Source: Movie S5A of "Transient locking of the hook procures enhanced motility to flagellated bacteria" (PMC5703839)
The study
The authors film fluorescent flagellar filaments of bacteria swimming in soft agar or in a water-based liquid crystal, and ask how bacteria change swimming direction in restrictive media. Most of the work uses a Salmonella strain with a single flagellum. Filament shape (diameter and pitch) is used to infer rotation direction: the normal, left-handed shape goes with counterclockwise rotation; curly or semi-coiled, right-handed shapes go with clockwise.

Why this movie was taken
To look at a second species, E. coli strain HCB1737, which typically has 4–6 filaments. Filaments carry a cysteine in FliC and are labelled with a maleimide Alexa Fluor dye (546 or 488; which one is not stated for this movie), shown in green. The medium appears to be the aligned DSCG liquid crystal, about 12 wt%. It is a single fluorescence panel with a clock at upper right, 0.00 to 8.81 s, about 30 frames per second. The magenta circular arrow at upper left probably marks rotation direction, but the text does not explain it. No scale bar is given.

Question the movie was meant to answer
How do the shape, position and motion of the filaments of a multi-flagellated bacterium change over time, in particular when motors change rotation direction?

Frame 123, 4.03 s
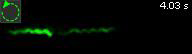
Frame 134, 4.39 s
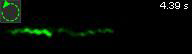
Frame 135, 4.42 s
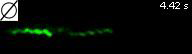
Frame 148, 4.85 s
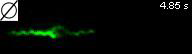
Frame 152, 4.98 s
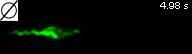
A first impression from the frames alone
One filament changes ends and the cell reverses without turning its body. Frames: the cell advances with the faint filament behind. Waves stop near 4.0 s, the filament bows, and from about 4.6 to 5.4 s it passes across the body to the bundle's end. The cell then swims back along nearly the same line, and waves again run toward the filament's free end. Known: in ordinary liquid, E. coli reorients by a tumble in which filaments fly apart. Inference: a brief switch and pause in one motor relocates the propeller, so the same counterclockwise spin pushes the opposite way. This would give a multi-flagellated cell a run-reverse behaviour when the medium blocks turning.

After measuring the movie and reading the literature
A flagellum flips sides and reverses the cell
An E. coli cell swimming in a liquid crystal stops, its trailing flagellum is drawn past the body to the other side, and the cell swims back the way it came; the source paper already shows and explains this event, and it assigns the driving rotation as clockwise, not counterclockwise as the first reader supposed.

What is missing comes first. Neither body nor hook is labelled, so a fixed body is inferred from the bright strand, and the locked hook cannot be tested. I could not confirm that waves run to the free end after the transfer. This is one event in one cell.

The event itself is real. The cell swims left at about 2 um/s with one faint filament trailing and a bright strand ahead, stops for about 0.7 s, then swims right at about the same speed. During the run, waves on the trailing filament travel toward its tip at an apparent 10 Hz, and this rate falls to about zero while the cell is still. The base meanwhile changes from short to long pitch, which gives the bow, while the outer half keeps its short pitch. Then the base goes across, the tip is pulled after it, and a loop passes along the body until about 5.4 s. The strand that appears beside the bright one is very probably the old trailing filament: the tail side loses about 13,500 counts while the bundle side gains 14,701-17,658, against null steps of at most about 7,000. The gain is larger than the loss, and overall signal drifts, so this is not exact bookkeeping.

The reader is right that a switch and pause relocate the propeller. By the source's reading the spin is clockwise, not counterclockwise: the measured 1.1 um pitch lies in its clockwise group, and the magenta icon means clockwise. The bright strand is no active propeller: the authors call it two stuck filaments that do not rotate, and its wave is indeed stationary (-0.3 Hz).

None of this is new. Fig. S1 shows this event with reversed arrows, and the text says that filaments of this strain flip to the opposite side. The authors credit a hook that locks and is swung round by the motor; bending at a shape change in the filament remains a live rival here.

Of four other movies, two show transfer with reversal: S5B (twice) and S2A. S6 shows a passive sweep without reversal, and S4A a switch without a flip, as the paper says. Related E. coli reversals are known from swarms, from CheY-less cells and from viscous Ficoll.

What remains is minor: the outer half shows no clear reversal of its wave during the labelled counterclockwise interval, but two fits disagree and the frame rate is low. Low interest, because the source already explains the event.

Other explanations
1. Same relocation driven by bending at the normal/curly junction, not a locked hook (about 35%). For: the base changes shape just before transfer; wild-type swarm reversals go with normal-to-curly change. Against: the authors' arguments that bends differ from 90 degrees and that about half of switches in the crystal give no flip. Would need hook and body labels and faster imaging; cannot be run here.
2. Hydrodynamic sweep as in S6 (under 5%). Against: the body is at rest and waves have stopped when transfer begins; in S6 the cell keeps its direction.
3. Body turns end over end (under 3%). Against: the bright strand keeps side and shape. A body label would be decisive; none exists.
4. The second strand is another filament (under 3%). Against: continuous frames and an intensity step about twice the largest null step. For: gain exceeds loss by 1,279-4,036, within the range of intensity drift.
5. Splice or display artefact (under 1%). No repeated frames, smooth track.

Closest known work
PMC5703839 (source, opened): the same cell and event, shown and explained; nothing central differs, so nothing central is left as new.
PMC7326100 (passages opened): E. coli reversals with filaments moving from tail to head, body axis often unchanged; in the CheY-less mutant without switch or shape change. It cites Turner 2010 for wild-type swarm reversals with normal-to-curly change (original not opened).
PMC7522084 (passages opened): W3110 escapes via 180-degree reversals without body reorientation and reverses in 15% Ficoll; ATCC10798 has permanently curly filaments and reverses by switching rotation sense rather than by moving the filament.
PMC5711944 (abstract only): P. putida tuft pushes, pulls or wraps; different flagellation.

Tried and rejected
First edge tracker jumped to the wrong edge and gave inconsistent velocities; replaced. First pitch fits on the bright strand hit search bounds or a fixed fallback; redone with a body-tied window, median 8.5 px. Frame-to-frame ridge difference did not separate rotation from noise. Lower-strand phase after transfer unstable, no claim made. Simple intensity bookkeeping was weak because the signal drifts; replaced by a step test against null steps. Automated tracks of S5B, S6 and S4A were contaminated by clock, icon or background; judged by eye.

